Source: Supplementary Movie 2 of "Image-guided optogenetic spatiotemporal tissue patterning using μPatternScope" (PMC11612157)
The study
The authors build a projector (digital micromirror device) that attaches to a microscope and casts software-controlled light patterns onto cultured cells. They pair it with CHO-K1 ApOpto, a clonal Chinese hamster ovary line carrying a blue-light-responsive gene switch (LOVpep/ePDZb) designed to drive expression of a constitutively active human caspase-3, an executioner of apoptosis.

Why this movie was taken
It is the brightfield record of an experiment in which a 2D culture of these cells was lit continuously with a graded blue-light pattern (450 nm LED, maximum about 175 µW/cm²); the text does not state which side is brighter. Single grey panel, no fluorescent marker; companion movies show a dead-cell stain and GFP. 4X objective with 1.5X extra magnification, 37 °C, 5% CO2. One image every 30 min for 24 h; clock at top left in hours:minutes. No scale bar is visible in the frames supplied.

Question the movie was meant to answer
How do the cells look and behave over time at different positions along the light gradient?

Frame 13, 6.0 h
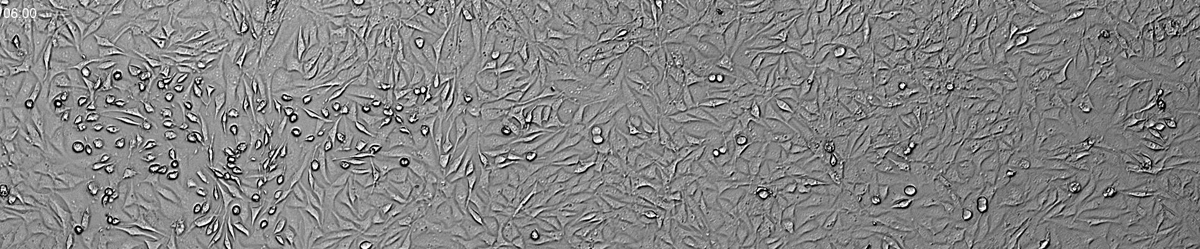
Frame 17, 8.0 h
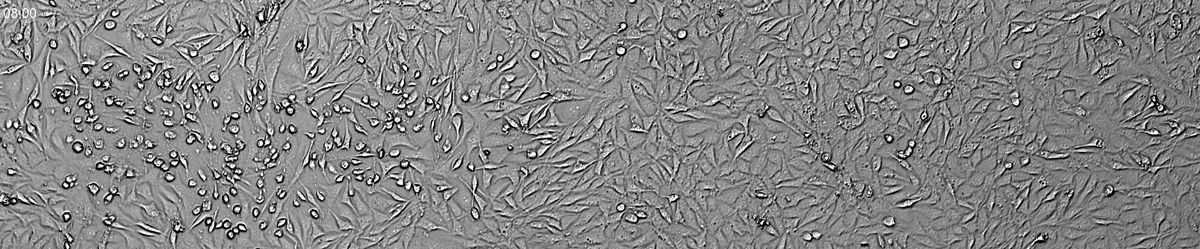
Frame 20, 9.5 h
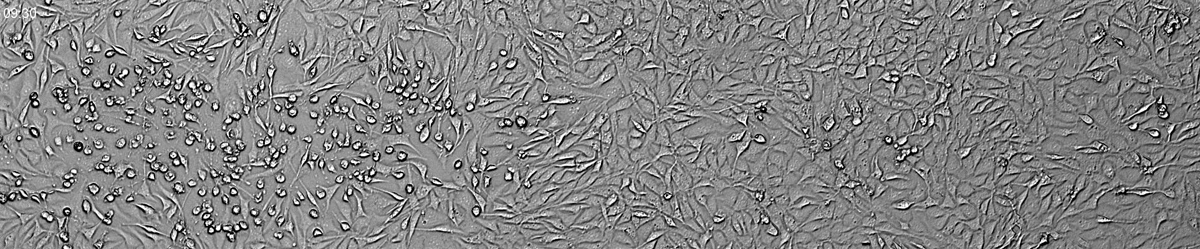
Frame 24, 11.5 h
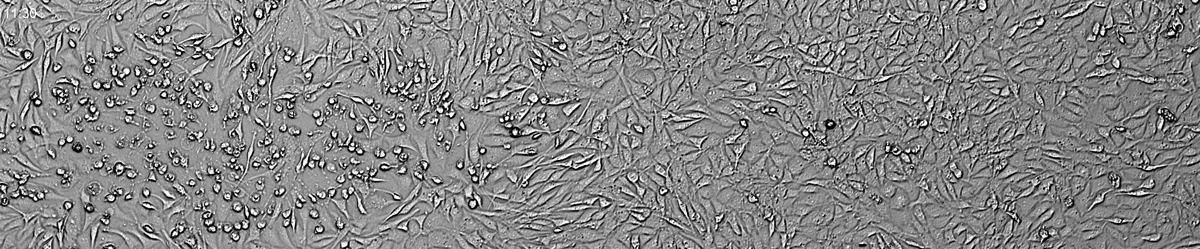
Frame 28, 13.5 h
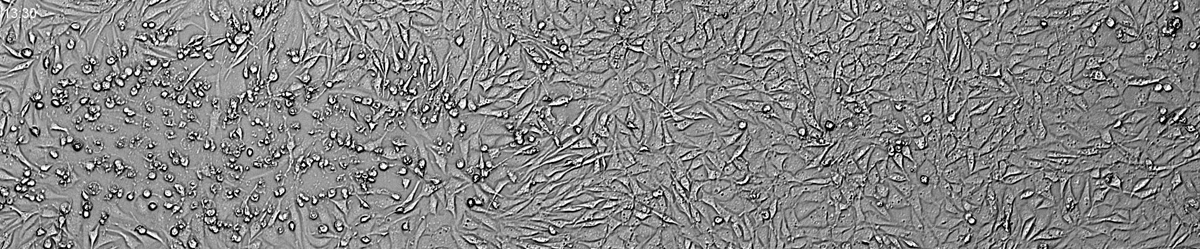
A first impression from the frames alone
Dead-cell dye enters near rounding, hours before GFP is lost: possible selective permeability. Notes: in the companion records dye enters around the time of rounding, and GFP is typically lost 6-8 h later, when this movie shows ballooning or collapse. Established: caspase-3 can open pannexin-1 by cleavage, which admits some small dyes, and can cleave DFNA5 to form larger pores. Inference: the first step may be a caspase-opened channel or small pore and the second true rupture, so dye-positive may mark caspase activity rather than completed death. The dye is not identified in the background, so its size and channel permeability are unknown.

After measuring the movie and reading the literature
Dying cells take up dye before losing protein
In one experiment, hamster cells killed by light-triggered caspase-3 rounded up and took up a dead-cell dye over about two hours, yet 134 of 137 fully timed cells in the bright zone kept their green fluorescent protein at least three hours longer, so a dye-positive cell may not yet have burst.

What could not be tested comes first. No movie has a second dye, a channel blocker, a knockout, or unsaturated images, and light-off recovery could not be followed because Movie 6's played tiles are held images. Cause is therefore inferred.

The timing itself is sound. Brightfield, SYTOX Blue and GFP movies of the one gradient experiment were registered and single cells followed through all three. In the bright zone a dying cell rounds and its GFP brightens. Dye appears at about the same time and climbs for two hours. Dye half-signal then precedes GFP loss by a median of five hours (IQR 4-6 h, n=141). Of 137 fully timed cells, 134 kept GFP for at least three hours and none lost it within one. GFP loss took one or two frames in 111 of 137, and brightfield contrast stepped down at the same frame. Isolated cells give the same lag, and it is tighter than shuffled pairs.

Several results go the other way. Nine of 193 tracks had dimmer GFP when dye arrived and were not timed. Twenty-four of 165 were censored. Outside the bright zone about 2 of 15 cells appear to have had lags near half an hour. Before GFP loss the dye image is cell-sized like the GFP image, and its halo shrinks when GFP goes. Some bleed-through is therefore likely, and dye onset should not be read to better than an hour. It is unlikely to explain the whole sequence: GFP-bright pixels before any death wave read dye about 59, dying cells reach about 248, and the dye stays at about 230-240 after GFP has gone.

The best reading is a small leak at rounding followed by rupture; trapped GFP is the main rival. The pannexin-1 version is weak, because SYTOX dyes are reported not to use pannexin, and SYTOX Blue uptake depends on gasdermin E in L929 cells. The pore cannot be named here.

The source paper uses SYTOX Blue as a death count and explains double-positive border cells by migration. In the tracks, double positivity is a stage lasting hours in fully lit cells, so that explanation is incomplete.

Nearest in print is dextran efflux only after SYTOX Blue staining (PMC8720079), with NINJ1 loss separating LDH release from Sytox Green uptake (PMC10657445). What remains new is the per-cell lag in this caspase-3 system, from one experiment. The next test is a second, larger impermeant dye, with faster sampling and unsaturated GFP.

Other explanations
1. GFP bleed-through into the SYTOX channel (440/20 excitation, 483/32 emission). For: filters overlap; dye and GFP profiles match before loss; the GFP-saturated area of dying cells also grows (12 to 26.5 px) while dye rises, so GFP may still be rising under saturation. The onset threshold of 70 is close to the live-cell bleed level. Against: unselected left-zone pixels at 0 h with GFP >=240 read dye 59 (90th percentile 80, n=78 px); one tracked cell stayed GFP-saturated for hours with dye about 50-70 (x78 y146); dying cells reach 222-248 with the saturated fraction nearly flat from 1 h (0.44 to 0.48); dye stays about 230-240 after GFP has gone. Caution: the 56-65 figure for GFP-saturated live blobs was computed on blobs chosen for low dye, so it is not independent evidence. Main cause: about 7%; minor contributor to onset and halo: likely.
2. SYTOX bleeding into GFP. GFP collapses while dye stays high. <3%.
3. One large opening at rounding with bound or trapped GFP. For: GFP solubility not established; GSDME allows influx up to 70 kDa dextran. Against: one- or two-frame loss in 111/137. About 15%.
4. GFP proteolysis or acid quenching. Against: abrupt loss. About 5%.
5. Live migrating cells over dead ones (the authors' border explanation). Isolated tracks give the same lag (n=64), though GFP does return in some tracks, as overlap would give.

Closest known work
Nearest: PMC8720079 (passages opened). Fas-killed L929 cells; significant dextran efflux only in SYTOX Blue positive cells, size dependent and GSDME independent. Same: SYTOX Blue precedes macromolecule loss. Differs: flow cytometry populations every 2 h; 10 kDa dextran enters before SYTOX Blue.
PMC10657445 (passages opened): NINJ1 loss cuts LDH release but not Sytox Green in secondary necrosis; population assays in MEFs.
PMC8289853 (opened): SYTOX Blue uptake depends on GSDME and separates from 7-AAD; SYTOX dyes not associated with pannexin.
PMC12697764 (passages opened): GSDME-independent secondary necrosis.
PMC10366993 (passages opened): optogenetic cell death; low DRAQ7 in sub-lethal cells, strong DRAQ7 with mCherry loss in pyroptotic cells; no caspase-3 lag found.
PMC7806264, PMC7556867: search listings only.
Left as new: the per-cell lag (median 5 h) between SYTOX Blue and GFP loss under light-induced caspase-3 in CHO-K1.

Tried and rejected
Bleed-through as the main cause (unlikely; not subtracted exactly because of saturation, and one control was selected on low dye). Neighbour contamination (isolated n=64 unchanged). Chance pairing (shuffle). Lag against x position or onset time in the left zone: r=-0.09 for both, no dependence detected, with censoring. Light-off recovery in Movie 6: failed as a test, since tiles freeze after scoring and position matching is uninformative (retained 0.93-0.99 against null 0.83-0.95).

